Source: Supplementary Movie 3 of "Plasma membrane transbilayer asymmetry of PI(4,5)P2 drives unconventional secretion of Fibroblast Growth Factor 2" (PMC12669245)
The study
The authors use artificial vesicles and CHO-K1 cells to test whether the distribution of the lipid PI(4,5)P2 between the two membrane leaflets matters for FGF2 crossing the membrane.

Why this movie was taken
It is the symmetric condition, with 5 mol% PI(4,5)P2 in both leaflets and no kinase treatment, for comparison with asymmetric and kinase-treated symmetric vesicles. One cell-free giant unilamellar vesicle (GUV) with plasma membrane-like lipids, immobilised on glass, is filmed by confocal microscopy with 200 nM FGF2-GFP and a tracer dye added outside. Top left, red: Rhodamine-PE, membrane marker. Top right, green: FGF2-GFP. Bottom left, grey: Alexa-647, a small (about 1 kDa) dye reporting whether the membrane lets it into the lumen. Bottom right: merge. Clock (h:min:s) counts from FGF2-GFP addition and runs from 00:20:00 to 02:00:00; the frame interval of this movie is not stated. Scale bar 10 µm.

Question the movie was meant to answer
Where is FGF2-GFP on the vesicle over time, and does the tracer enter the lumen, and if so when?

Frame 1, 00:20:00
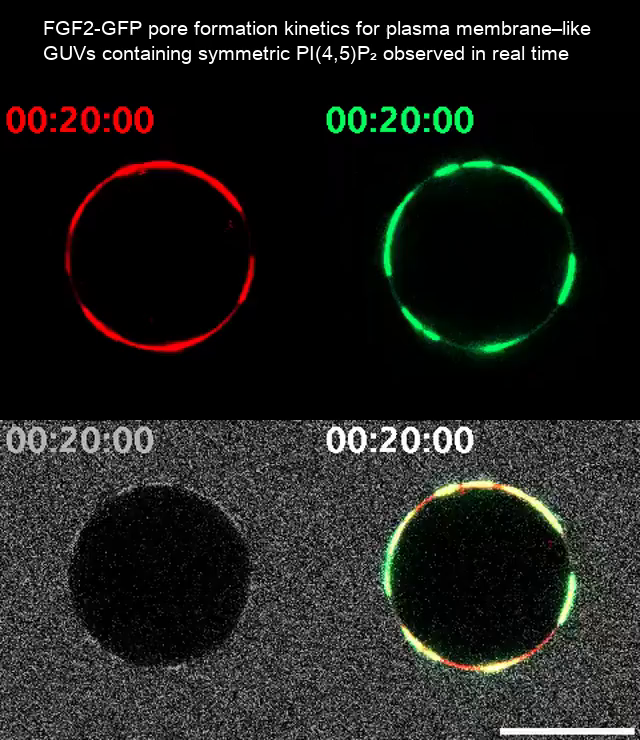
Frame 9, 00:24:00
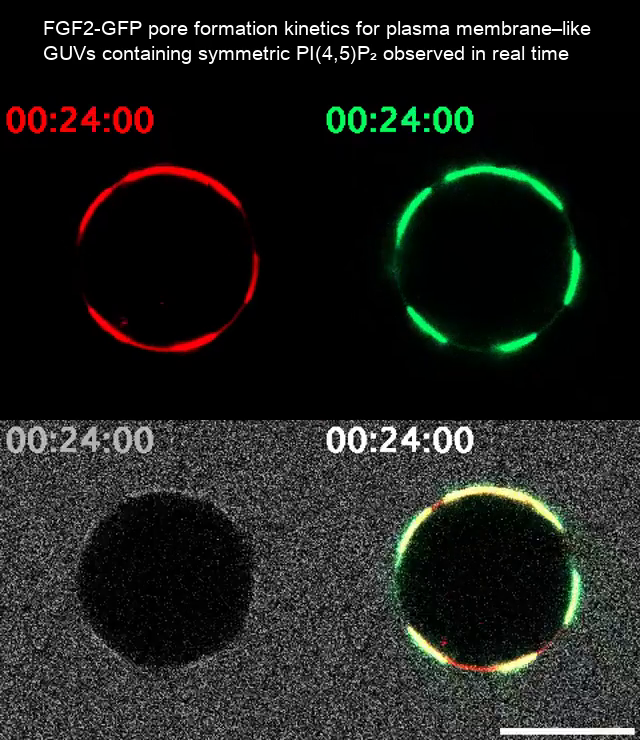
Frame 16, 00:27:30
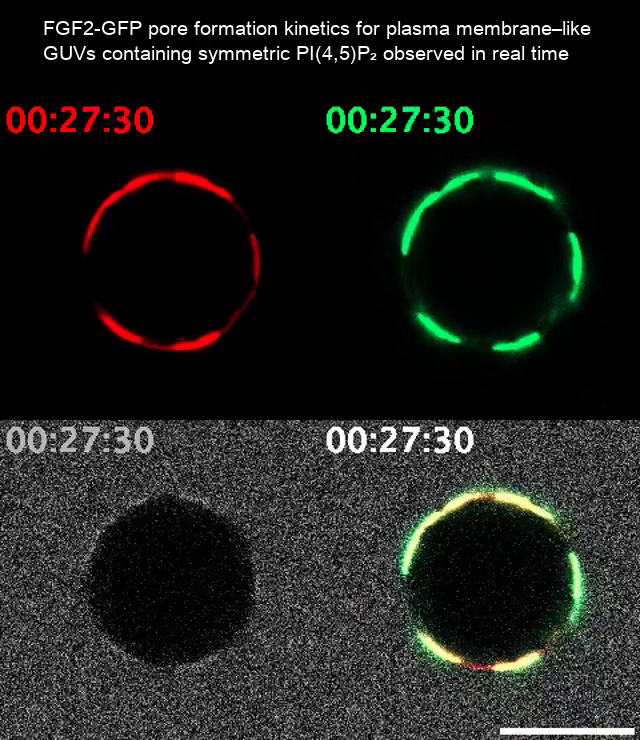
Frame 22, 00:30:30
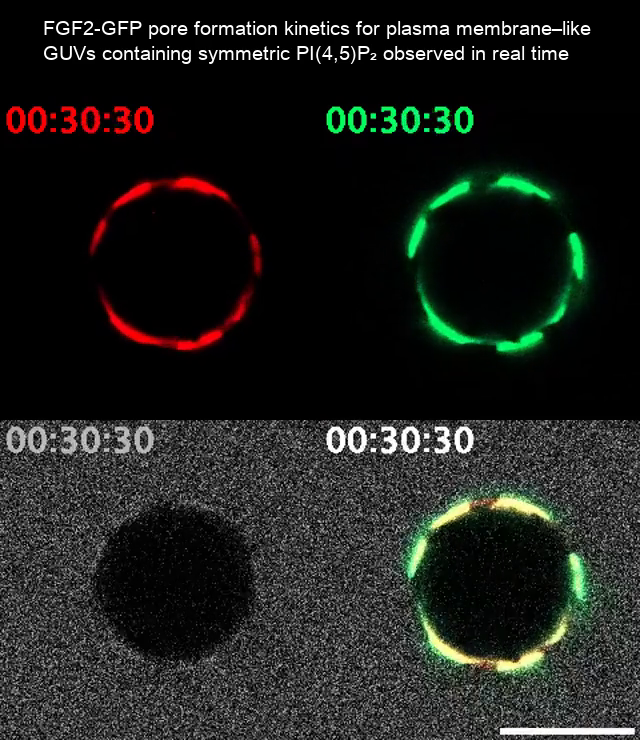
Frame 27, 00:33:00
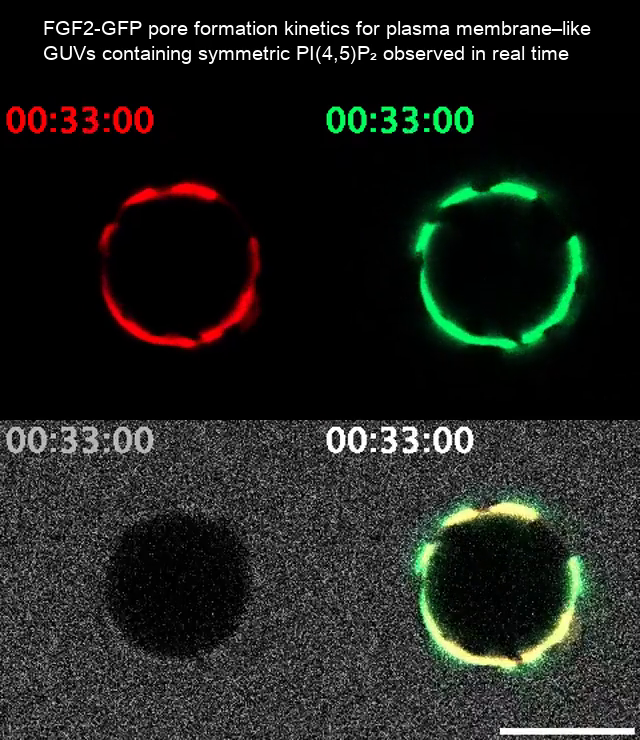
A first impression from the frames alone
Recruitment and permeability are separated by more than 80 minutes with no visible precursor on the membrane. Frames show dense FGF2-GFP at 20 min and a lumen still dark at 91 min. The notes record it dark at 100 min, about a fifth of the outside signal at 105 min and about half at 110 min. FGF2 layout at 110 min closely matches earlier sections at the same level, so no domain event announces the leak. Inference: a hidden slow step limits opening, such as oligomer maturation, slow PI(4,5)P2 redistribution between leaflets or slow density growth. A slowly developing leaflet imbalance would be especially interesting here, because the movie starts from symmetry. Patch brightness is near display saturation, so a rise in density could be missed.

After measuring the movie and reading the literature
FGF2 coats vesicles long before they leak
FGF2 already coats the artificial vesicle at 20 minutes, yet a small dye stays out until some time between 100 and 105 minutes, a delay the paper itself measures; no sudden membrane change was seen in the frames before it, although the protein patches had slowly sharpened earlier.

What causes the delay cannot be tested with these movies: there is no long no-FGF2 film, no unsaturated GFP and no leaflet assay. What can be checked is timing and appearance.

FGF2 leaves cells by opening a pore in the membrane it binds. In this symmetric vesicle the first reader saw early binding, very late tracer entry and nothing on the membrane to announce it.

The delay is real. At 20 min FGF2-GFP patches cover about two thirds of the rim, near display saturation. The lumen stays at about 0.076 of the outside signal to 100 min without upward trend, then reaches 0.22, 0.54 and 0.78 at 105, 110 and 120 min. Binding precedes entry in 3 of 3 FGF2 movies, with lumens dark to 40:00 (asymmetric) and 86:30 (kinase-treated). A lag above 80 min after visible binding is shown for this one vesicle.

'No precursor' is overstated. Two of three frames after entry match earlier sections of the same radius (about 0.99); the last looks different. No abrupt change was seen before entry, but sampling there is 5 min or coarser. Slow change did occur in 2 of 2 movies measured: in the main one, GFP in the weakest part of the rim halves between 20 and 40 min while patches thicken slightly; in the kinase-treated one this runs through the whole wait. Focus drift and saturation limit both.

The delay is the paper's own result: Figure 4C plots eight vesicles per condition and Figure 5 repeats it in bulk. The paper explains it by an energy barrier lowered by PI(4,5)P2 asymmetry. The nearest other paper, PMC10267887, reports late-leaking vesicles with a lag of 60-180 min, and functional oligomers that form early and do not evolve. I favour barrier-limited opening at about 60%. Clustered onset times and rising FGF2 density on late-leaking vesicles speak for an accumulating process instead, at about 28%. Slow leaflet redistribution is untested. Light damage as sole cause is unlikely, because bulk vesicles not followed by time-lapse show the same timing.

Two details remain. Filling here takes over 15 min; the other four vesicles seen fill within a minute or two. And the figure labels this vesicle's pore formation 02:00, while entry starts at 100-105 min and the 0.6 criterion would be crossed between 110 and 120 min. That is too small to overturn the roughly 50-min contrast between conditions.

Verdict: a correct reading of an already plotted delay, with 'no visible precursor' overstated. Low novelty.

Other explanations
1. Slow growth of FGF2 density or patch sharpening to a threshold (about 28%, may act together with the barrier). For: rim thickness rises and gap GFP falls in 2 of 2 movies measured; density and oligomer size rise on initially intact vesicles; clustered onset times. Against: in the main movie most of the gap change is over by about 40 min, an hour before leakage; the display is saturated; focus drift also changes thickness.
2. Slowly developing leaflet imbalance, the first reader's favourite (about 5%). For: built-in asymmetry shortens the lag. Against: no movie measures leaflets, and no mechanism for moving this charged lipid across the bilayer is shown. Untested.
3. Light damage from about 140 three-channel exposures (about 5% as sole cause). For: RhPE signal falls about 40% by frame 141. Against: bulk vesicles, not followed by time-lapse, show the same 40 versus 90 min pattern, and PI(4)P vesicles no FGF2-dependent leakage.
4. Spontaneous leakage without FGF2 (about 2% for the average effect; cannot be excluded for this one vesicle). The paper subtracts no-protein leakage; the earlier study reports 12-14% leaky vesicles without protein.
5. Tracer display or focus artefact (under 1%): outside signal is steady while the ratio rises tenfold.

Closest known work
Nearest outside the source: PMC10267887 (opened): FGF2-GFP on individual vesicles with tracer leakage; those intact at first that later leak do so 'typically with a lag time of 60-180 min', with density and oligomer size measured on the same vesicles. Same: the delay and the proposed brightness experiment. Differs: two time windows rather than continuous filming; 68% already leaky at 60-120 min.
PMC12669245 (source, opened): same vesicle, same delay, 8 vesicles per condition.
PMC5601999 (opened): FGF2 pore formation and translocation at 180 min; endpoint, not onset.
PMC10945597 (opened): oligomerisation mutants such as C95A in the same assay at 180 min; covers part of the proposed test.
PMC9010882 (search result only): hypothesis of ordered nanodomains.
Left as new: only unreplicated side details, namely the slow fill of one vesicle and the early patch sharpening in two.

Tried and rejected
Early luminal rise (frames 20-29) as pre-leakage: rejected, follows section radius and resets on refocus. Shrinkage as precursor: not accepted, since earlier drifts of the same kind reset on refocus; the 2 px fall in movie 5's last two frames, with the leak, is unresolved. Bright bud on the lower rim as the leak site: not supported, present in earlier sections long before onset (opening sheets). Regression of gap and halo signals on time and radius: halo residuals of -9 to -13 show the extrapolation fails, so replaced by radius-matched ranges. At fixed angles the gap rise after onset is seen in some gaps and absent in others. Saturated rim sums as density: not trusted. A first run on movie 5 failed on a neighbouring bright object and was redone with masking.

